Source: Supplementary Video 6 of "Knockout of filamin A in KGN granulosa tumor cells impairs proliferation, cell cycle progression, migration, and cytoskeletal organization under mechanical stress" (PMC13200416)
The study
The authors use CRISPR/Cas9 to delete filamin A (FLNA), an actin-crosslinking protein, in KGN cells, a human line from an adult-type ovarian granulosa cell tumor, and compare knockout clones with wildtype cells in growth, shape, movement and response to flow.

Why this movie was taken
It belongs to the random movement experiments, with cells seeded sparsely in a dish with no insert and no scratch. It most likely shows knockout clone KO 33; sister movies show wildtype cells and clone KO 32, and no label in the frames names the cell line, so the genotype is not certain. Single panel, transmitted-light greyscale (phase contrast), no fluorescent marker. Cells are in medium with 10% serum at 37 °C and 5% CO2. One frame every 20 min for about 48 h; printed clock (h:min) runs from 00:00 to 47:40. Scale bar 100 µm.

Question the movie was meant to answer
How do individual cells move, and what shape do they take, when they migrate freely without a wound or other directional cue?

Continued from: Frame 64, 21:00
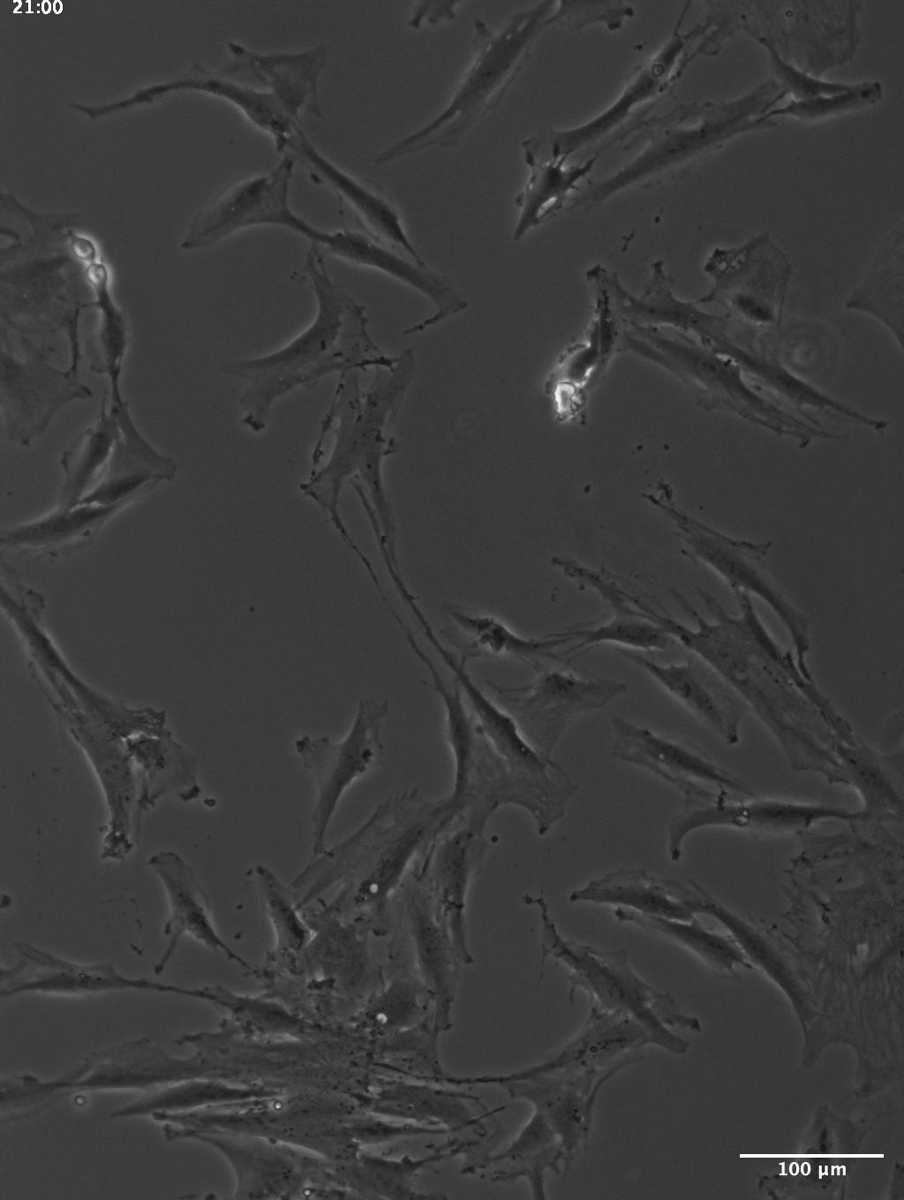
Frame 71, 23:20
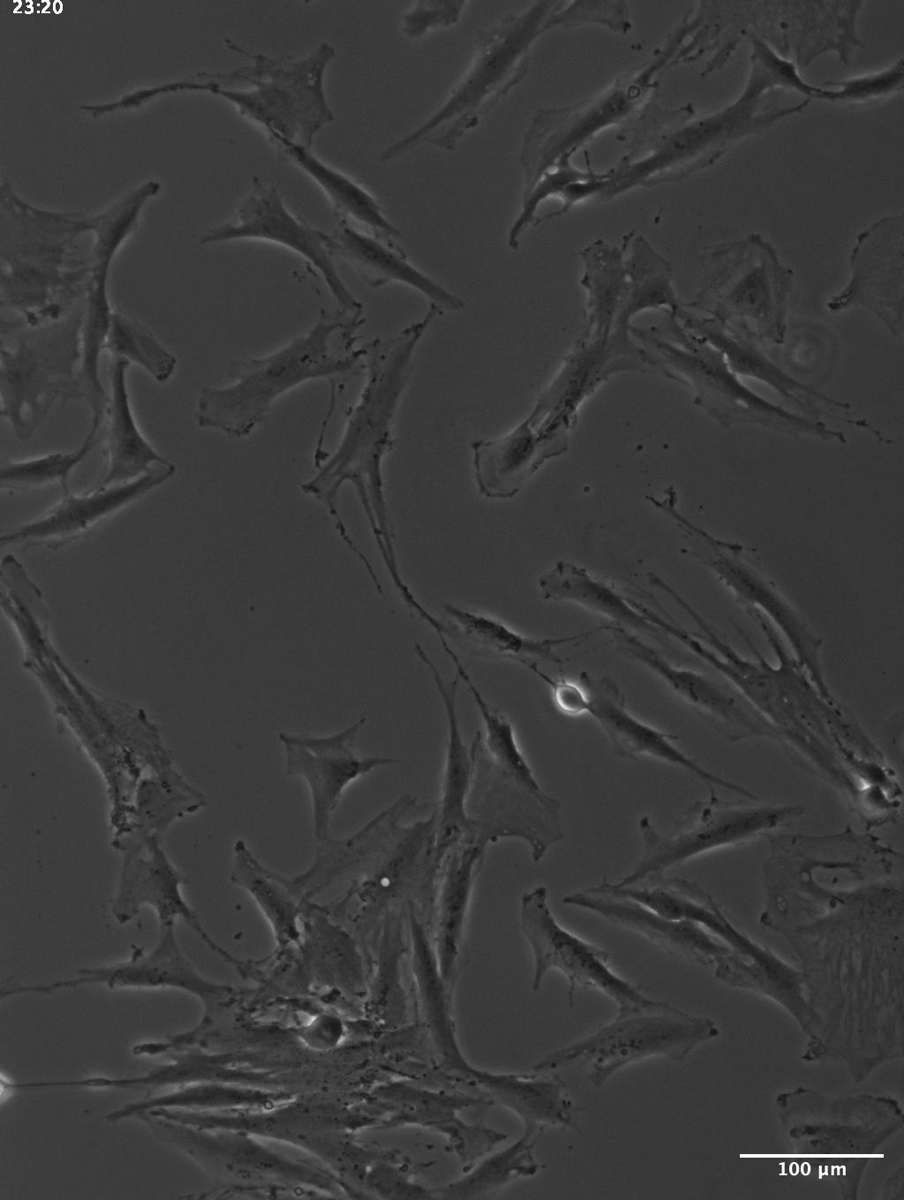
The population is still recovering quickly from rounding. The irregular cell in the upper centre, uncertain at 21:00, was most likely dividing: it respreads by 21:20 and by 22:00 a bright seam separates two bodies, each with its own dark nuclear region, where one cell had been. The lower daughter pushes a broad lamella into open space by 22:40. In the upper-right group a contracting cell becomes a sphere at 21:40, shows two bodies by 22:00 and flattens by 22:40, a mitosis. A sphere at the right edge at 23:00 is probably cleaving by 23:20. The cell right of the central cluster links up with a spindle neighbour, then rounds within the last 20 min, still tethered; it is probably entering mitosis. A cell in the bottom group is also a near-sphere at 23:20.

The pointed sheet at right draws back its upper edge by tens of micrometres, and its short spikes become long parallel fibres, as expected if adhesions hold while contractility pulls the membrane back. Above the central cluster, one of the two long strands has finally parted, supporting the idea that they were under tension, while the other still holds.

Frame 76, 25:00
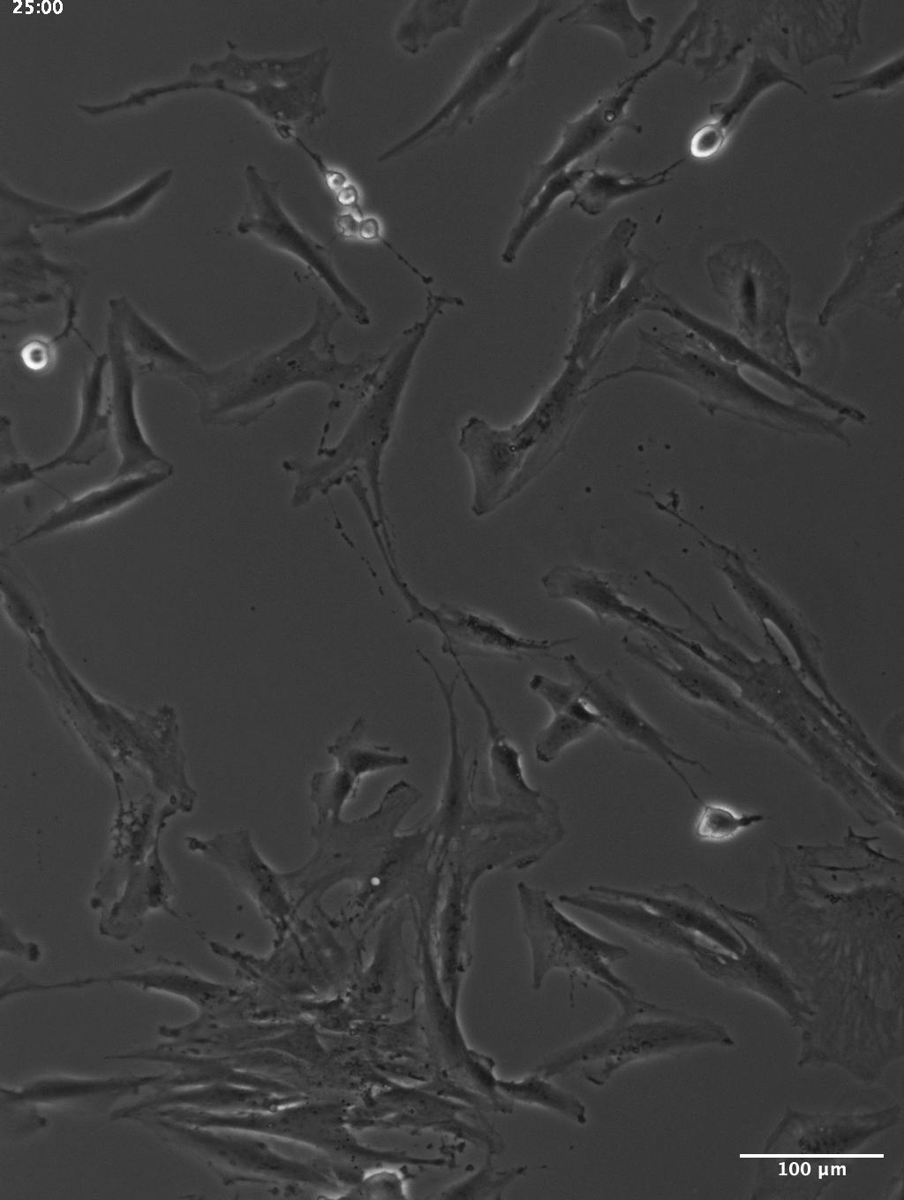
The population is in a burst of division, and the frames capture how briefly these cells let go of the dish. The cell right of the central cluster was mitotic: it shows two bodies at 23:40, and its daughters have spread at their neighbour's end by 24:40. The small multipolar cell above the bottom group rounds, cleaves and respreads as two daughters between 23:40 and 24:40. A cell at that group's right end is a tethered sphere at 24:00, two-lobed at 24:20 and two flattened bodies joined by a waist at 24:40, so it too divided.

Most striking, two adjoining spindles in the upper middle round together by 24:40, and by 25:00 each has cleaved, leaving four small bodies along retained threads. Such synchrony would fit sisters that share cycle timing, although their lineage is not established here. New spheres at upper left and upper right are probably mitotic, while the spindle at right has contracted to an angular mass and remains ambiguous.

Elsewhere cells mostly reshape in place: the surviving strand above the central cluster still holds, and the parted one persists as a beaded remnant.

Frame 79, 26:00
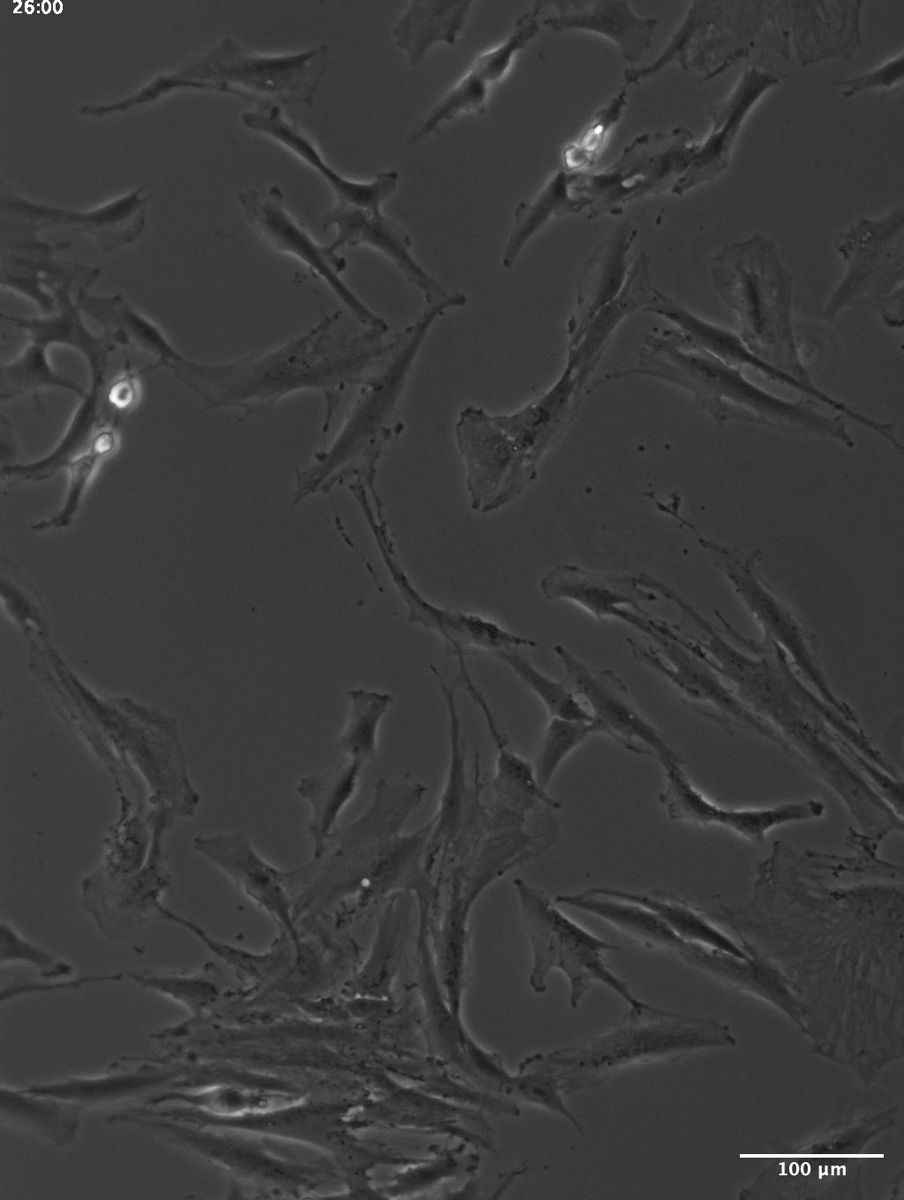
The burst of division continues, and most dividing cells regain their grip within a frame or two of cleavage. The four bodies in the upper middle are already elongating along their old threads at 25:20, consistent with retained fibres guiding respreading. The ambiguous mass at right was mitotic: it shows two bodies at 25:20 and becomes a stretched, still-joined pair by 25:40. The spheres flagged at upper left and upper right also give way to flattened cells, probably daughters.

New divisions follow. The long spindle at top centre thickens by 25:20, has two lobes at 25:40 and is two spread daughters in line by 26:00. In the left group, the lower spindle rounds and cleaves by 25:40; one daughter then extends along the retained process while its sister stays rounded. The tall neighbour narrows, then becomes a sphere by 26:00, probably entering mitosis. An upper-right cell stays spherical from 25:20 to 25:40 and is probably cleaving now. Net travel remains small, with the long strand above the central cluster still holding.

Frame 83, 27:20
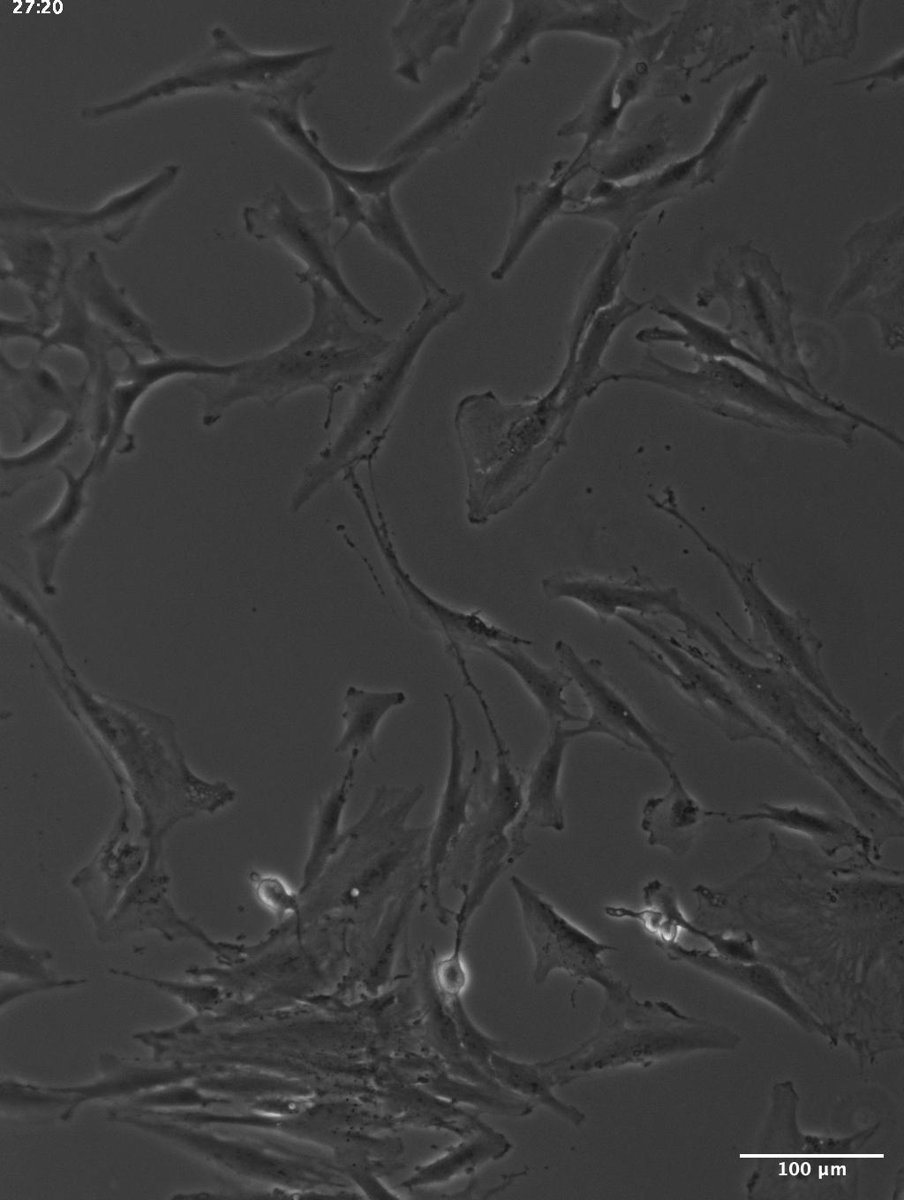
The division burst carries on, with cells shedding adhesion and regaining it within about 40 min. In the left group, the tall neighbour's rounding was probably mitotic, as two bodies lie in its place at 26:20. All the rounded cells there are flattened by 26:40; one then reaches along the retained process toward the neighbouring sheet while another spreads downward. In the bottom group, a brightening cell shows two bodies at 26:20 and is flat at 26:40. Of the paired spindles beside the big striated sheet, one rounds by 26:20 and shows two bodies at 26:40. Its partner pulls in its tapered end, rounds at 27:00 and shows two bodies at 27:20, so these may also be closely timed sisters. Two fresh spheres at 27:20 in and beside the bottom group, the central one still tethered, are probably entering mitosis.

The still-joined daughters at right now pull apart: one crawls roughly 30 µm toward the big striated sheet while its sister fans out almost in place. The waist between them thins to a thread that holds to 27:20, probably the remains of the division bridge, so the tension that separates sisters also moves one of them.

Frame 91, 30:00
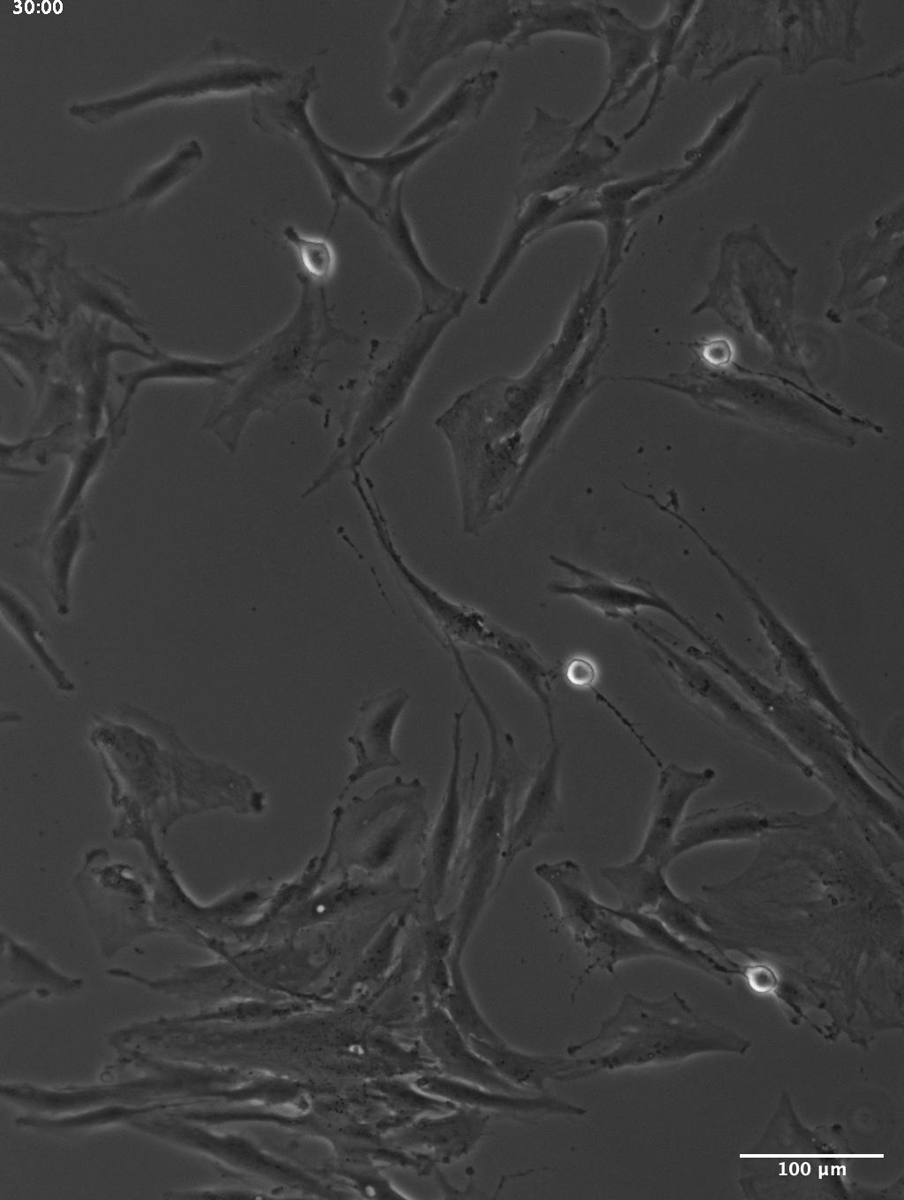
The division burst continues, with cells losing their grip within about 20 min and regaining it over roughly 20 to 40 min. Both spheres flagged at 27:20 were mitotic, each showing two bodies by 27:40. The wedge-shaped cell right of the bottom group rounds on retained fibres by 27:40 and shows two bodies at 28:20. It respreads through knobby protrusions at 28:40, then its daughters flatten against their right-hand neighbours. Another pair of bodies appears at the bottom group's upper edge at 28:20, and one likely daughter spreads into a broad fan into open space by 29:40, probably by actin-driven lamellar growth.

Four more cells are spheres at 30:00, probably entering mitosis. The central spindle, still fully extended at 29:40, collapses within 20 min, leaving a beaded tether. That speed suggests adhesion release under high cortical tension.

The lower-left sheet's long tail, stretched to its neighbour, has let go by 29:40, leaving a blunt, widened edge. Rear release thus reshapes the cell more than it moves it.

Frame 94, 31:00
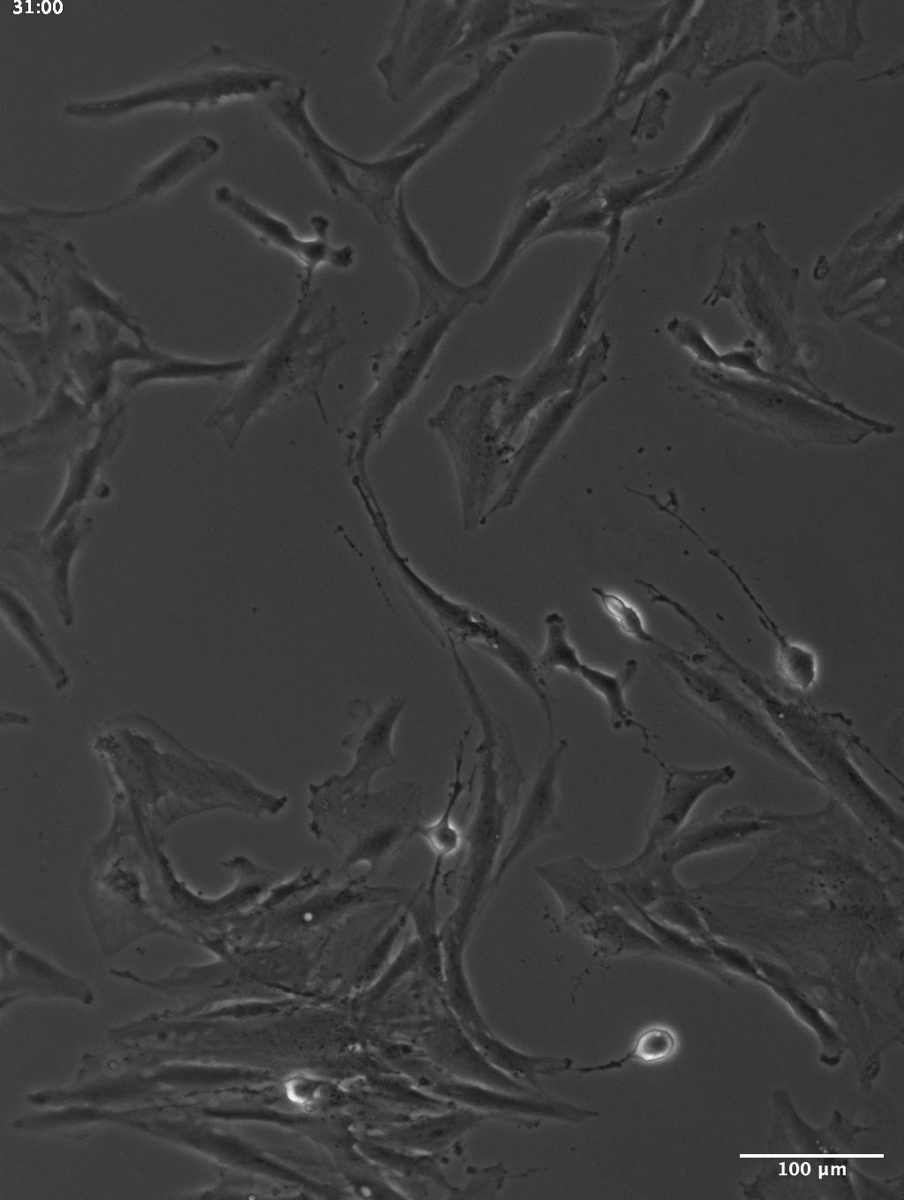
All four spheres flagged at 30:00 were mitotic. Three show two bodies at 30:20, and the one along the lower-right sheet already lies there as two flattening bodies, so regaining grip can be as quick as losing it. The central and upper-left daughters push blunt processes away from each other while a narrow waist still joins them. This fits outward actin protrusion at the poles while the furrow region stays contractile, and the lower central daughter extends along the beaded tether toward its neighbour.

The wave goes on. The spindle right of the central pair, spread at 30:00, is a sphere at 30:20, two-lobed at 30:40 and elongating by 31:00. The broad cell right of the bottom group narrows at 30:40, then becomes a tethered sphere. The long right-hand cell and a lower-central spindle also contract by 31:00, leaving beaded threads, and a cell within the bottom group rounds; all four are probably entering mitosis.

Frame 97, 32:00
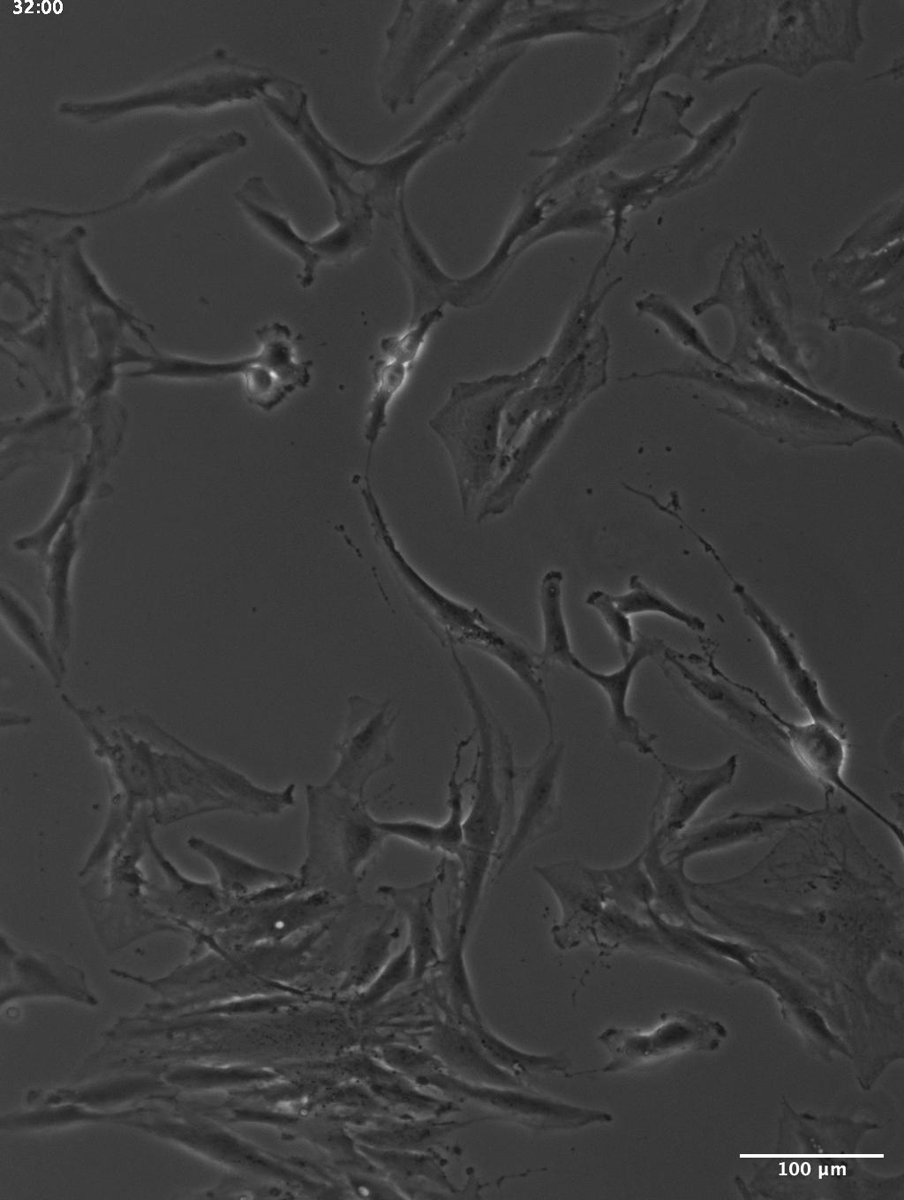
The division wave continues, and the cells flagged at 31:00 were mitotic: the two at right show paired bodies at 31:20, the bottom-group one is lobed then and flat by 31:40, and the lower-central one cleaves across its retained threads at 31:20. Its daughters form a bridge toward cells on either side by 31:40, leaving most of the branched threads behind. That qualifies the earlier idea that fibres guide respreading: they seem to offer footholds but do not always set the axis. At right, by contrast, one daughter lengthens back along its beaded thread.

The sheet at the end of the left group's process goes from spread to sphere by 31:20 and to two bodies by 31:40. At 32:00 its daughters carry knobby protrusions, probably blebs where the cortex detaches under pressure. Filamin loss could favour these, but blebs also occur in normal division. The cell above the long central strand rounds by 31:40, then elongates with several bright lobes, probably dividing. The long spindle beside the right-hand daughters bulges by 32:00, probably entering mitosis.

